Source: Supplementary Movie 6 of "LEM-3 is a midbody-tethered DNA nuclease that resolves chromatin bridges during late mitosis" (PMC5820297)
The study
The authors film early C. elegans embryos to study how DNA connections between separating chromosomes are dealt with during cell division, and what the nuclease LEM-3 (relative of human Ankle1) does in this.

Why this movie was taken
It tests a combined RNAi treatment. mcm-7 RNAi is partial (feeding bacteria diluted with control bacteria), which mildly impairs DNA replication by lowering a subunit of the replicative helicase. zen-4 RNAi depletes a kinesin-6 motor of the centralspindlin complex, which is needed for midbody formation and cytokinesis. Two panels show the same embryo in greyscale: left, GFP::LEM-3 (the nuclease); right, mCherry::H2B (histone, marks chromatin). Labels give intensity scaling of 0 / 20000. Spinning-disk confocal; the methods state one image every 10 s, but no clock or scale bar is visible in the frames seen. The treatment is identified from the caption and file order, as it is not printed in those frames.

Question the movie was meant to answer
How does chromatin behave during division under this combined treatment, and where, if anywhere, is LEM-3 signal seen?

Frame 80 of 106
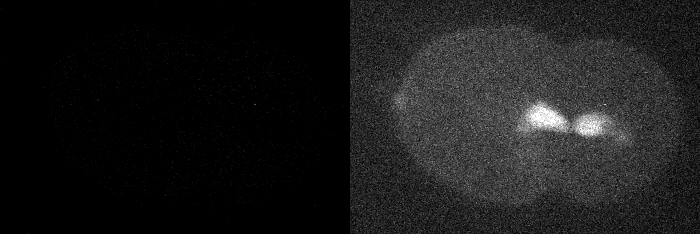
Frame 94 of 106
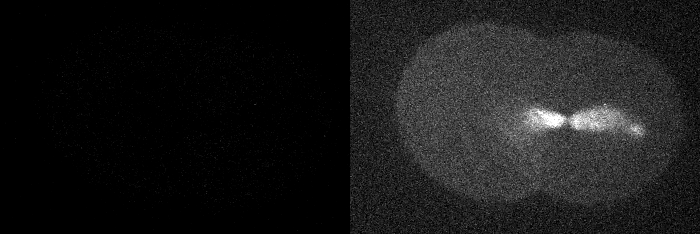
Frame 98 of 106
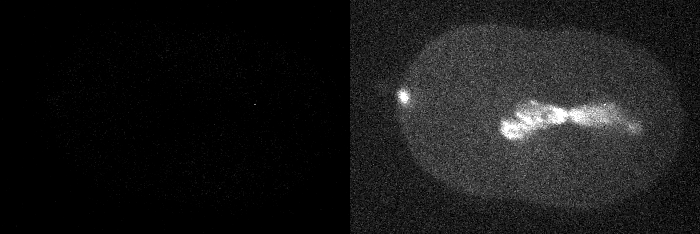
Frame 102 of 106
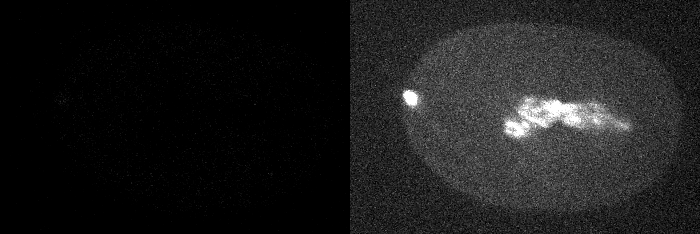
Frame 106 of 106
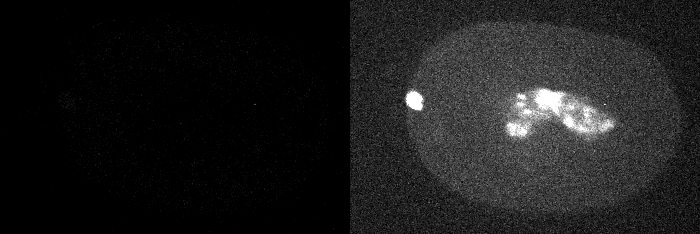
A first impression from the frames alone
The anterior chromatin seems to condense before the posterior chromatin, although the two are joined and division is failing. Seen: in frames 97-100 the anterior part is already clumped, with a bright-rimmed end lobe, while the posterior part is smooth and even. Posterior clumps appear only around frames 102-106. In frame 106 the anterior part is separate small bodies with little haze, while the posterior part is still an oval with bright edges and internal haze, like a nucleus whose envelope is not yet open. Established: in normal two-cell embryos the anterior cell enters mitosis before the posterior cell, helped by polarity-dependent enrichment of mitotic regulators. Inference: an anterior-first timing difference may survive in linked nuclei even as the furrow opens, so it may not need completed cell separation. A furrow that partly divided the cytoplasm until about frame 98, or tilt of the chromatin through focus, could also explain it.

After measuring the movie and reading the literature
Front-first chromosome clumping, blurred by a refocus
In one worm embryo that failed to split in two, the front half of the joined chromatin looks clumped up to about a minute before the back half, but the microscope was refocused at exactly that moment, so a true delay is not shown.

What could not be tested comes first. This is one embryo. The focal plane jumped at frames 95-97, just where the difference appears, and there is no z-stack and no membrane or envelope marker. A noise-resistant structure measure does not show an anterior lead: both halves rise at the refocus frame, the posterior by more, and the anterior value is scarcely above its value at frames 80-84. The posterior edge is also blurrier after the jump than before.

In a normal two-cell worm embryo the anterior cell divides about two minutes before the posterior one. The first reader asked whether that order survives when the nuclei are tied by a chromatin bridge and the furrow is collapsing.

The appearance itself is real. At frames 97-100 the anterior chromatin is lobed and clumped and the posterior looks even; posterior clumps become distinct from about 100-102, and at 106 the posterior is an oval with internal haze. What favours a true delay is that the posterior was smooth when in good focus at frames 90-93, and that its brightest spots strengthen over about four frames after focus returned, while the anterior stays level near the display ceiling. That is about 40 s in this embryo.

Anterior-first condensation occurs in 3 of the 4 other movies opened, but as the ordinary pattern. In wild-type Movie 1 and mcm-7 RNAi Movie 3 the measure detects it; in Movie 5 it is seen by eye with a membrane between the halves. In Movie 3 the anterior chromatin is fully condensed while a bridged posterior nucleus remains smooth for at least 20 frames, so in that embryo a bridge did not synchronise the nuclei. The only other embryo with an opening furrow, Movie 7, is saturated: 0 of 1 testable.

The furrow notch is still measurable at frames 96-97 and gone by 99. The anterior lead is thus already present while the embryo is partly divided, and the ends then converge. A lag left over from partial division explains this without a gradient acting in shared cytoplasm. The zen-4-only embryo in Fig. 4 shows two touching nuclei equally condensed at 700 s, which speaks against a persistent lag, in one embryo at one time.

I put a small real anterior lead at about 50%, focus and shape alone at about 40%, and other causes at about 10%. Polarity, PLK-1 and checkpoint roles are untested here. The source paper prints the picture in Fig. 4, and I found no comment on timing in what I read. No paper found tested the point.

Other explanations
(a) Focus, tilt and lobe shape alone, with no true lag: about 40%. FOR: the refocus coincides with the change; posterior edge sharpness drops; structure rises in both halves at 97; the anterior is several small lobes that look textured anyway. AGAINST: posterior p95 and discrete clumps keep developing after refocus.

(b) A lag maintained by a polarity gradient in truly shared cytoplasm: about 10% (a sub-reading of the best explanation). FOR: haze differs at 106, about 7 frames after the notch has gone. AGAINST: the lead is present at 97, while a notch remains, and the ends then converge; zen-4-only nuclei look equal at 700 s.

(c) Centrosome position, unequal DNA content, or replication delay of the posterior: about 10%. Replication-checkpoint delay of P1 is known, but there is no marker for any of these here.

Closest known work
Nearest opened: PMC7859328, a PLK-1 review. Same: anterior AB enters mitosis before posterior P1, which divides about 2 min later, through delayed replication and checkpoint activity in P1 and PLK-1/cyclin B3 enrichment in AB. Differs: separated cells; no failed cytokinesis in the parts read. Left as possibly new: only whether the lead persists in joined chromatin as the furrow opens, and this movie does not establish it.

Not opened (titles and openings only): PMC5058509, cell-type responses to replication stress in early embryos; PMC7255879, more CYB-3 in AB.

PMC5820297 (source, keyword reading and figures): same condition in Fig. 4, timing not discussed in what I read. Searches found no study of mitotic timing in cytokinesis-defective first divisions; they cover open titles and abstracts only.

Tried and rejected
An unbounded neck finder put the neck in the wrong place, replaced by a bounded search with hand-set necks from frame 100. Difference-of-Gaussian texture was noise-sensitive, replaced by lag autocovariance at 2-3 px, where noise correlation is about 0. Repeated frames: not a cause in 86-106, differences 18-20; only frames 1-2 have a small difference, 2.1. Saturation: 1-13% of anterior pixels and 1-11% of posterior pixels from 97 on, so p95 near 180 is partly a ceiling. Movie 7 as replicate: saturated. Convex-hull 'empty' fraction: about 0-2% in both halves, no difference.

